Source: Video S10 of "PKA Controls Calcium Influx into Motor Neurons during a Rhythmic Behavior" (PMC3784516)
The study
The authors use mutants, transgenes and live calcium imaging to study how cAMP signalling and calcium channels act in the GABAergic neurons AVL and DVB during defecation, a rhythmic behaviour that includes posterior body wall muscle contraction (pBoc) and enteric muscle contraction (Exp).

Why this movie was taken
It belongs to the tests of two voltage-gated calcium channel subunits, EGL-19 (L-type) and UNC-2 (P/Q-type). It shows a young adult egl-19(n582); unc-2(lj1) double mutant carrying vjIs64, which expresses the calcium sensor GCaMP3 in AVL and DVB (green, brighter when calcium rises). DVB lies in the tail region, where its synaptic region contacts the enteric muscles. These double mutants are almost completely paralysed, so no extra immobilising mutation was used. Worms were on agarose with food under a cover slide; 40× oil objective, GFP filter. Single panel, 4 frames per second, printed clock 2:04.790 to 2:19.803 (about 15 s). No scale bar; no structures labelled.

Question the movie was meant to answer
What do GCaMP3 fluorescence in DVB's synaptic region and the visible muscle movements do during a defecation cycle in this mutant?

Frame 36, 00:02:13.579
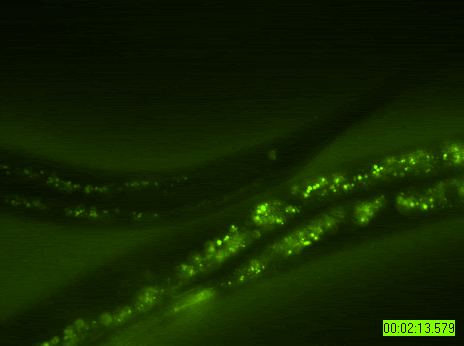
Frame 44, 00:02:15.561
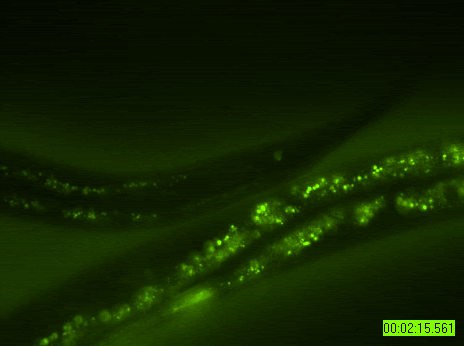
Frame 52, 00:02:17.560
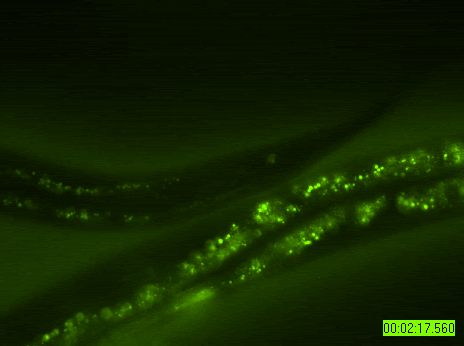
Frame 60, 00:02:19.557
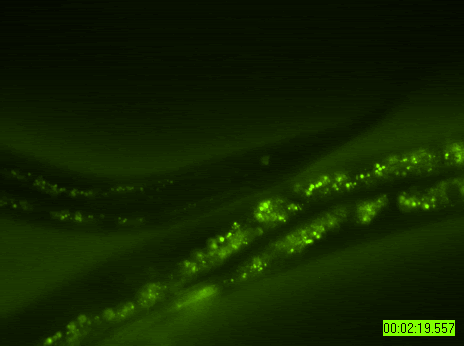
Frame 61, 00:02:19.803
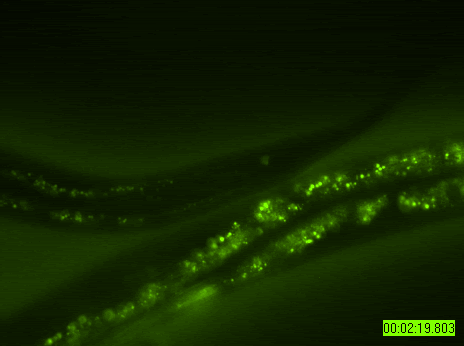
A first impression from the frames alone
Abrupt one-frame brightening and roughly 5 s decay in an unidentified sensor-positive cell outside the tail being studied. Seen: the patch stays fairly steady, steps up between about 2:14.6 and 2:15.1, then fades over the next 5 s, while gut granules right beside it neither brighten nor shift, so refocusing or lamp change is unlikely. The patch is smooth and tapered, unlike gut granules. Inference: a fast rise and slower decay is the shape of a GCaMP transient, so a muscle or neuron expressing the sensor, expected only in AVL and DVB, may be firing in a double mutant with reduced EGL-19 and no UNC-2. If so, a strong calcium event is still possible in some cell without normal function of either channel. The cell is unidentified and it may belong to a second worm. The event comes about 7 s after the probable pBoc onset, but one event cannot show coupling.

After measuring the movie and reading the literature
A cell outside the filmed tail flashes once
In one 15-second movie of a nearly paralysed worm, an unidentified patch in the body lying beside the filmed tail brightened once within a quarter of a second and faded over about five seconds, which looks like a calcium signal in a cell the study was not measuring, though no control for this was possible.

This movie was made to ask whether DVB, the tail neuron that triggers expulsion, fires in a worm with reduced EGL-19 and no UNC-2. The reader noticed one flash of a spindle-shaped patch in the body lying alongside. The decisive tests, calcium-insensitive GFP, a cell marker, a z-stack, more cycles and a wider view, cannot be run on these files. What follows is 1 event in 1 movie.

Seen: between frames 40 and 41 the patch gains 18 counts over a baseline varying by 0.4, about 20%. It holds for about 1.2 s, is half gone at 2.3 s and back at about 5 s. Granules and background stay flat and motion is about 0.4 px. The change is one smooth oval without a rim. A blind detector ranks it first in S10 and the DVB spike first in S1, though it ranks known spikes only third in S11 and S12 and misses the weak one in S9.

Against a simple reading: the patch had already drifted by 10% during the tail contraction. Gut about 60 µm away moved by 2.4 µm half a second after the flash, but the tail moved at the same time, the same gut also moved at pBoc onset, and the patch did not shorten. A causal link is untested.

Inferred: a real calcium transient (0.8), with focus the main rival. The cell is unknown. Gut on both sides and no pharynx argue against the AVL soma and the head mesodermal cell, which otherwise spikes with AVL. Vulval or body wall muscle with leaky expression is likeliest, at about 0.45; vulval muscles show transients. Another neuron remains possible.

Timing is suggestive at most. The flash is 6.9 s after pBoc onset; the DVB axon in S9, same genotype, peaks about 6.7 s after it. That is one cycle each, and the patch may belong to a second worm. My own DVB measure has little power: the S9 soma barely changes during its axon spike, and the S10 preanal signal rises slowly before the flash. DVB silence rests on the caption.

The channel argument is weak. n582 reduces EGL-19 rather than removing it (established knowledge), and the source already reports DVB spikes surviving in this double mutant (Fig. 7). Figures 4-7 and S4 hold only DVB calcium data, and no passage found mentions this patch. What is left as new is small: one unreported, probably off-target signal, and a warning that this sensor line may light other cells.

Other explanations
1) Focus or tilt, 0.1. For: 10% drift in frames 12-30. Against: that took about ten frames; this is one frame with 0.4 px motion and stable neighbours. Not excluded without a z-stack.
2) Lamp, exposure or encoding, 0.02. Against: background and granules flat, no step of this size elsewhere.
3) AVL, or another neuron, 0.25 together (AVL itself 0.05). For: 6.9 s after pBoc onset, near the S9 DVB axon peak about 6.7 s after onset (1 cycle each); Methods mention AVL firing in coiled worms. Against AVL: gut on both sides, no pharynx in view, too wide for an in-focus axon, no DVB step.
4) Head mesodermal cell, 0.05. For: fires within 250 ms of AVL, with aBoc. Against: gut runs about 75 µm past the patch with no bulb in view; 0.2 versus 12-fold rise; half-decay 2.3 versus 9.55 s.
5) A second worm, which would make timing against this tail's pBoc chance: about even odds, compatible with any cell type above.

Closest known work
Nearest: PMC3784516 (source, opened). Calcium spikes survive in DVB of egl-19;unc-2, so a transient surviving this double mutant is already its conclusion. Left as new: only that 1 patch elsewhere brightened once.
PMC5142809 (opened, passages): vulval muscle twitch transients, with a deliberate muscle sensor and normal channels; nearest if the cell is vulval muscle.
PMC10349088 (opened, passages): AVL and hmc spikes with aBoc; differs in site, size and decay.
PMC9120479 (opened, passages): Punc-47mini GCaMP6f; AVL and DVB fire together; AVL spikes severely compromised in egl-19;unc-2; a DVC signal in a strain that also carries an inx-16 construct; coiled worms excluded.
PMC7252377 (opened, passages): egg-laying and defecation are coupled; no such recording found.
Searches gave no matching report in titles and abstracts.

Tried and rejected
Lamp step, saturation and patch movement at the step. Slow refocus: present earlier, but ten times slower. Patch contraction: no shortening. AVL soma: no pharynx in view. DVB step at frame 41: none in soma or rough preanal measure, but that measure has low power. Left-gut brightness drop in a check: registration artefact of real displacement, not used. Tail tracking failed in a check, redone in a check. S1 and S11 traces in a check jump between blobs and are used only qualitatively. Withdrawn from the first draft: 'anterior-type' movement, and that tail DVB shows no rise as an independent result.

